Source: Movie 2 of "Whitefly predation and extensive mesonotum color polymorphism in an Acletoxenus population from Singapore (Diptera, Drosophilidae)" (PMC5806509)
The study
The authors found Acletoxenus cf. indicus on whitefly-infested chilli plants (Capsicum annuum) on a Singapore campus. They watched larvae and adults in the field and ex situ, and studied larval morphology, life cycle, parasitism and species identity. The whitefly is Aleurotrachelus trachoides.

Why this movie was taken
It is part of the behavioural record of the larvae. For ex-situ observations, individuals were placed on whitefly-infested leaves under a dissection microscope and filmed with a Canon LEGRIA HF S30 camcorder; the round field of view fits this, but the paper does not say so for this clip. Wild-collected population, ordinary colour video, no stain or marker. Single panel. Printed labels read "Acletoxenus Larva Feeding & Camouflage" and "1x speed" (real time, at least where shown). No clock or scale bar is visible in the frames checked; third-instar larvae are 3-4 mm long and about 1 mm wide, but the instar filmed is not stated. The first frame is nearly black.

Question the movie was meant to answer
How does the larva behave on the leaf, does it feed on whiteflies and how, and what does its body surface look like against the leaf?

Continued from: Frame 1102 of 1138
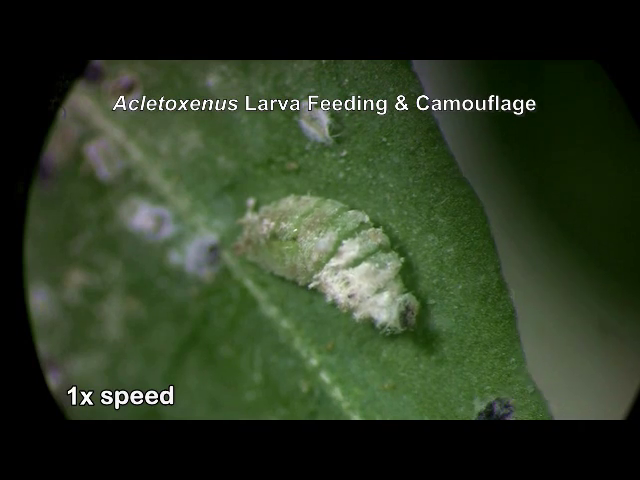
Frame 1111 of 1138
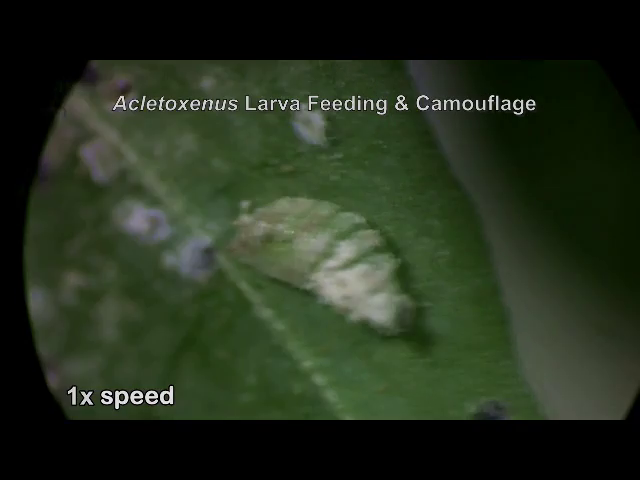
The larva keeps its head at the detached whitefly case and does nothing new in these nine frames, about a third of a second at true speed if playback is about 30 frames per second. The leaf slips slightly, carrying the larva, the vein and the whiteflies behind its rear together, so the larva has neither crawled nor swung its head. The dark case still caps the front, and its hold again survives a small disturbance.

So short a stretch could miss a slow pull or a single pumping stroke, so it is no evidence that feeding has stopped. The picture blurs and begins to fade, which makes the wax look smooth and hides the case's fringe; the coat has not been lost. The blocks and the bare green grooves between them keep their order. Whether the case is being drained further or will be glued to the back remains open.

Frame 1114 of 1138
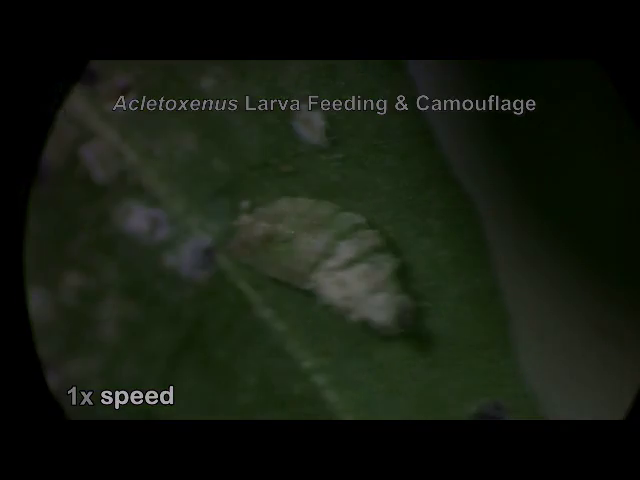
The larva holds still with the detached whitefly case at its head, and neither visibly changes over these three frames, about a tenth of a second at true speed if playback is about 30 frames per second. Its rear keeps its place by the vein and neighbouring whiteflies, and the dark case still caps the front. The dimming is the closing fade, not a change in the animal. So brief a span could not reveal a pumping stroke or slow pull, so feeding may well be continuing.

The green, thinly coated rear blends with the leaf, whereas the wax-laden front stands out on this bare stretch and resembles the fringed whiteflies behind it. The load would therefore probably disguise the larva best among its prey, though no enemy tests that here. The clip is ending with search, contact, lifting and carrying shown; fluid intake and gluing of this case to the back remain unseen.

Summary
The larva is a legless predator that searches with its flexible front end, creeping forward in short steps between sweeps, and carries whitefly wax stuck to its back. The opening (frames 1-181) shows no behaviour and is probably a frozen image. Times below assume 30 frames per second and the printed 7x label, and are minimums where the magnification changes (near frames 557, 755 and 810), because filming was cut there. From frame 301 to about 535, roughly 55 seconds, it stretches and swings its head, twice stops just short of a pale whitefly, and twice briefly meets a dark puparium before settling on it. It then presses its front further onto the prey (563-607), holds nearly still, and after at least a minute shifts its body and tips the prey off the leaf (787-809). For roughly 40 seconds more (to frame 997) it swings the case about and crawls to a new heading. At frames 1102-1114, the last few seconds at true speed, the case still caps its head. Muscle contraction against body fluid probably drives these movements; mouth hooks and pharyngeal pumping probably do the feeding, but neither is seen.

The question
The movie answers this partly. Behaviour is clear: head-swinging search with brief contacts (301-535), prolonged contact (535-797), lifting (797-809), then carrying and turning (811-1102). Feeding is strongly suggested by the long hold, the forward push and the case, which looks ragged with a paler patch after lifting, but stabbing, fluid intake and complete emptying are not seen. The surface is clear in frames 442, 688 and 811: a green, thinly coated rear resembling the leaf, and a front bearing thick white blocks resembling the whiteflies' wax. A dark spot in one block may be a prey remnant. Gluing of the new case is not shown, and whether the cover deceives enemies is untested.

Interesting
1. The wax forms blocks separated by bare grooves and keeps its order through strong bending. Attachment may be limited to particular segment areas, so the larva can flex without losing its cover. The pattern is certain in this animal; the cause is a guess. Clean larvae could be filmed as they regain wax, and their mucus and cuticle examined by electron microscopy.

2. The larva met the dark puparium twice, each time leaving it, before it stayed. It may sample prey by touch or very short-range chemical cues before committing, or may simply have failed to grip. The encounters are clear from above, though a head held just over the wax would look the same; sampling is a guess. Side-view filming of many larvae offered full, empty and solvent-washed cases would separate these.

3. The larva lifted its prey only after at least a minute, then kept it on its head. Another clip of the study (Movie 1) shows a larva lifting a whitefly, setting it down pale and leaving it. The case kept here is still partly dark, so it may not yet be drained, or it may be about to join the load. The sequence is clear; its purpose is uncertain. Longer side-view filming, with dye-fed whiteflies, could time intake against lifting and show where cases end up.

